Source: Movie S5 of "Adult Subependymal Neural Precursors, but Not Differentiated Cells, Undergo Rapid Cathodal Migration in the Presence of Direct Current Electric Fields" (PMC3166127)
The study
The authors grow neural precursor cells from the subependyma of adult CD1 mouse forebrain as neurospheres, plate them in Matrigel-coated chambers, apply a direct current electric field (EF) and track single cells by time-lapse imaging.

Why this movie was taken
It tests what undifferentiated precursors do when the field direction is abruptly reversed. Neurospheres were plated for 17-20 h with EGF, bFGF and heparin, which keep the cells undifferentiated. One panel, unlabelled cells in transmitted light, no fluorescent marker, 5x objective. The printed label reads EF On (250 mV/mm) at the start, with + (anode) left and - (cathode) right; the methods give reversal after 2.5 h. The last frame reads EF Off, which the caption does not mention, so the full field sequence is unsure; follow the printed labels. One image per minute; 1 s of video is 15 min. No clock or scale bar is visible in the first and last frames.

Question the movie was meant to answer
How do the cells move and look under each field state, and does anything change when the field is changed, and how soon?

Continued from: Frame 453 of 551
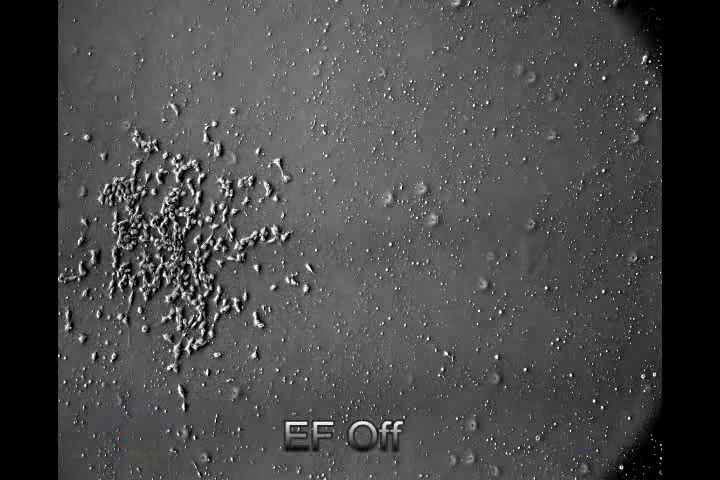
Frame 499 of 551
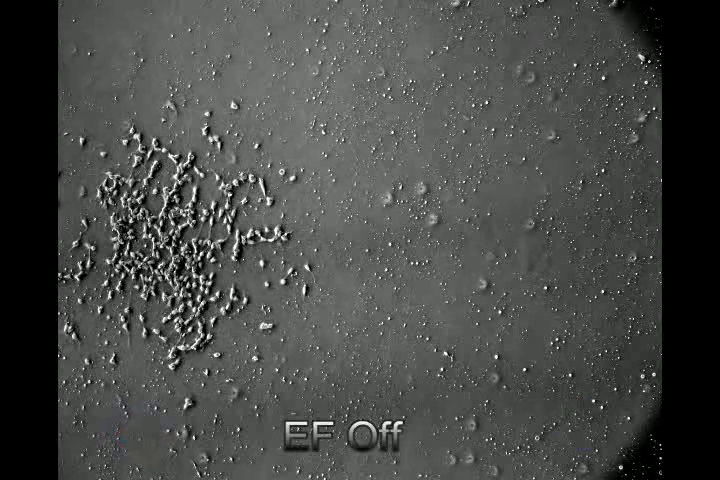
The precursors stay active without the field but lose their shared direction. Over these 28 or so minutes the average cell should have gained about three quarters of a diameter toward the former cathode at its earlier pace, and the freer ones well over one. Instead, a weakening carry-over ends within about ten minutes, and the drift then averages nothing, with as many moving cells heading one way as the other. The row ahead of the old core holds position, the isolated cell beyond the lower tip shortens and drifts a little the other way, and a body at the lower trailing edge swings round and drifts about one diameter away from the former cathode. The directional bias therefore probably needs a continuous cue.

The cytoskeleton still remodels: the thin process below the cathodal flank fades, and the core opens into a mesh of short strands, probably through local adhesion and traction. At the upper trailing edge a spindle draws in its long process and becomes a sharply round, ring-like body, possibly entering mitosis.

Net movement over ten minutes also falls by about a third compared with the reversed field. Real slowing and more back-and-forth motion could both contribute, so the field mainly steers but may also speed these cells.

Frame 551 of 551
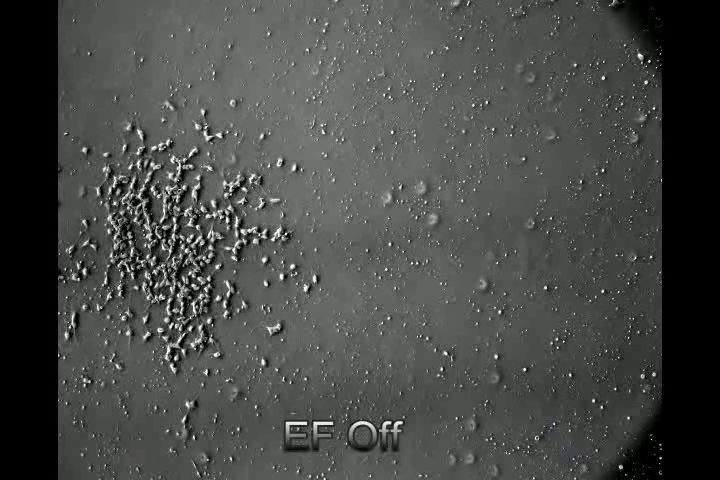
The precursors remain active an hour after the field went off, but still regain no shared direction. The row ahead of the old core holds its place, whereas a few cells near the upper trailing edge shift mainly across the former field line. The compact body at the lower trailing edge bends into a crescent, then becomes several-pointed, drifting about one diameter further from the former cathode. The isolated cell beyond the lower tip lengthens again but hardly travels. Such changes fit protrusions that extend and retract without one side being consistently favoured.

The rounded cell at the upper trailing edge, after about 20 minutes as a smooth ring, becomes two-lobed within a few minutes and stays as a touching pair, so it has probably divided; the precursors evidently keep cycling in EGF and bFGF. Elsewhere, the looped chain at the lower tip breaks into shorter pieces, and core cells fill the gap below the row, probably by local crawling.

Cells thus keep remodelling without the field but need it for sustained, shared migration. They also crawl about a third more slowly than under the reversed field, so the field may support speed as well as direction. In Dictyostelium these two responses are controlled separately (PMC6679393).

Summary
Adult mouse forebrain precursors crawl on Matrigel by extending protrusions, gripping and releasing their rear; the field biases which side becomes the front, probably through asymmetric membrane or signalling proteins. At the start, mostly compact cells surround a crowded core. Within the first 10-20 minutes most moving cells already head for the cathode; over about 40 minutes the drift strengthens and fringe cells elongate. It continues to about 150 minutes, with the leading single cell gaining roughly one diameter per ten minutes while many cells in groups lag.

The printed polarity then reverses. The leader continues for about 5 minutes, turns and crawls toward the new cathode; the colony follows within 10 minutes while debris stays fixed. This lasts two hours, to about 270 minutes, as the core breaks into strands and cells in contact pull together, separate or trail thin processes. After the label changes to EF Off, cells still remodel, and one probably divides, but they lose shared direction within about ten minutes and do not regain it in the remaining hour. Steering therefore probably needs a continuous cue.

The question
The movie answers this clearly for direction, less so for speed and shape. Under the first field, cells drift cathodally, with the bias present almost from the start (frames 1-249). They show no immediate response at the switch (253), at the planned 2.5 h, but typically turn about 4 minutes later; redirected migration is complete by 289 and continues to 451. Without the field, shared drift is gone by 499 and absent at 551, while shapes keep changing. The study's field-free movie likewise shows crawling without lasting shared drift, and its field-removal movie loses drift in the same way. Crawling speed falls by about a third after EF Off, but back-and-forth motion may hide some of the path. Some cells and many strands lie across the field as they travel, so their shape does not report direction. This movie has no pre-field period.

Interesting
1. The cells redirect faster than the first drift builds: about 10 minutes for the colony after reversal, against 30-40 minutes at the start, although the first bias is visible within 10-20 minutes. Already motile cells may re-steer easily, whereas compact ones must first gain speed. Moderately sure of the difference, unsure of the cause, because the true field onset is unknown. Test: record before onset, vary field-free time, and image PI3K and Rac reporters.

2. The cells may also crawl faster in the field. In related work on these precursors, bipolar pulses raised speed without giving direction (PMC4413998), so the two could be separate. Fairly sure of the fall after EF Off, less that the field causes it. Test: repeat on-off cycles with labelled nuclei, and compare full path speed.

3. Contact does not have one effect: the rosette stalls, a small cluster moves intact, and a row forms along the field, while tethered cells travel stretched across it. Adhesion may obstruct, coordinate or shape cells. Moderately sure, from few groups. Test: track many groups by size, perturb N-cadherin, and cut threads by laser.

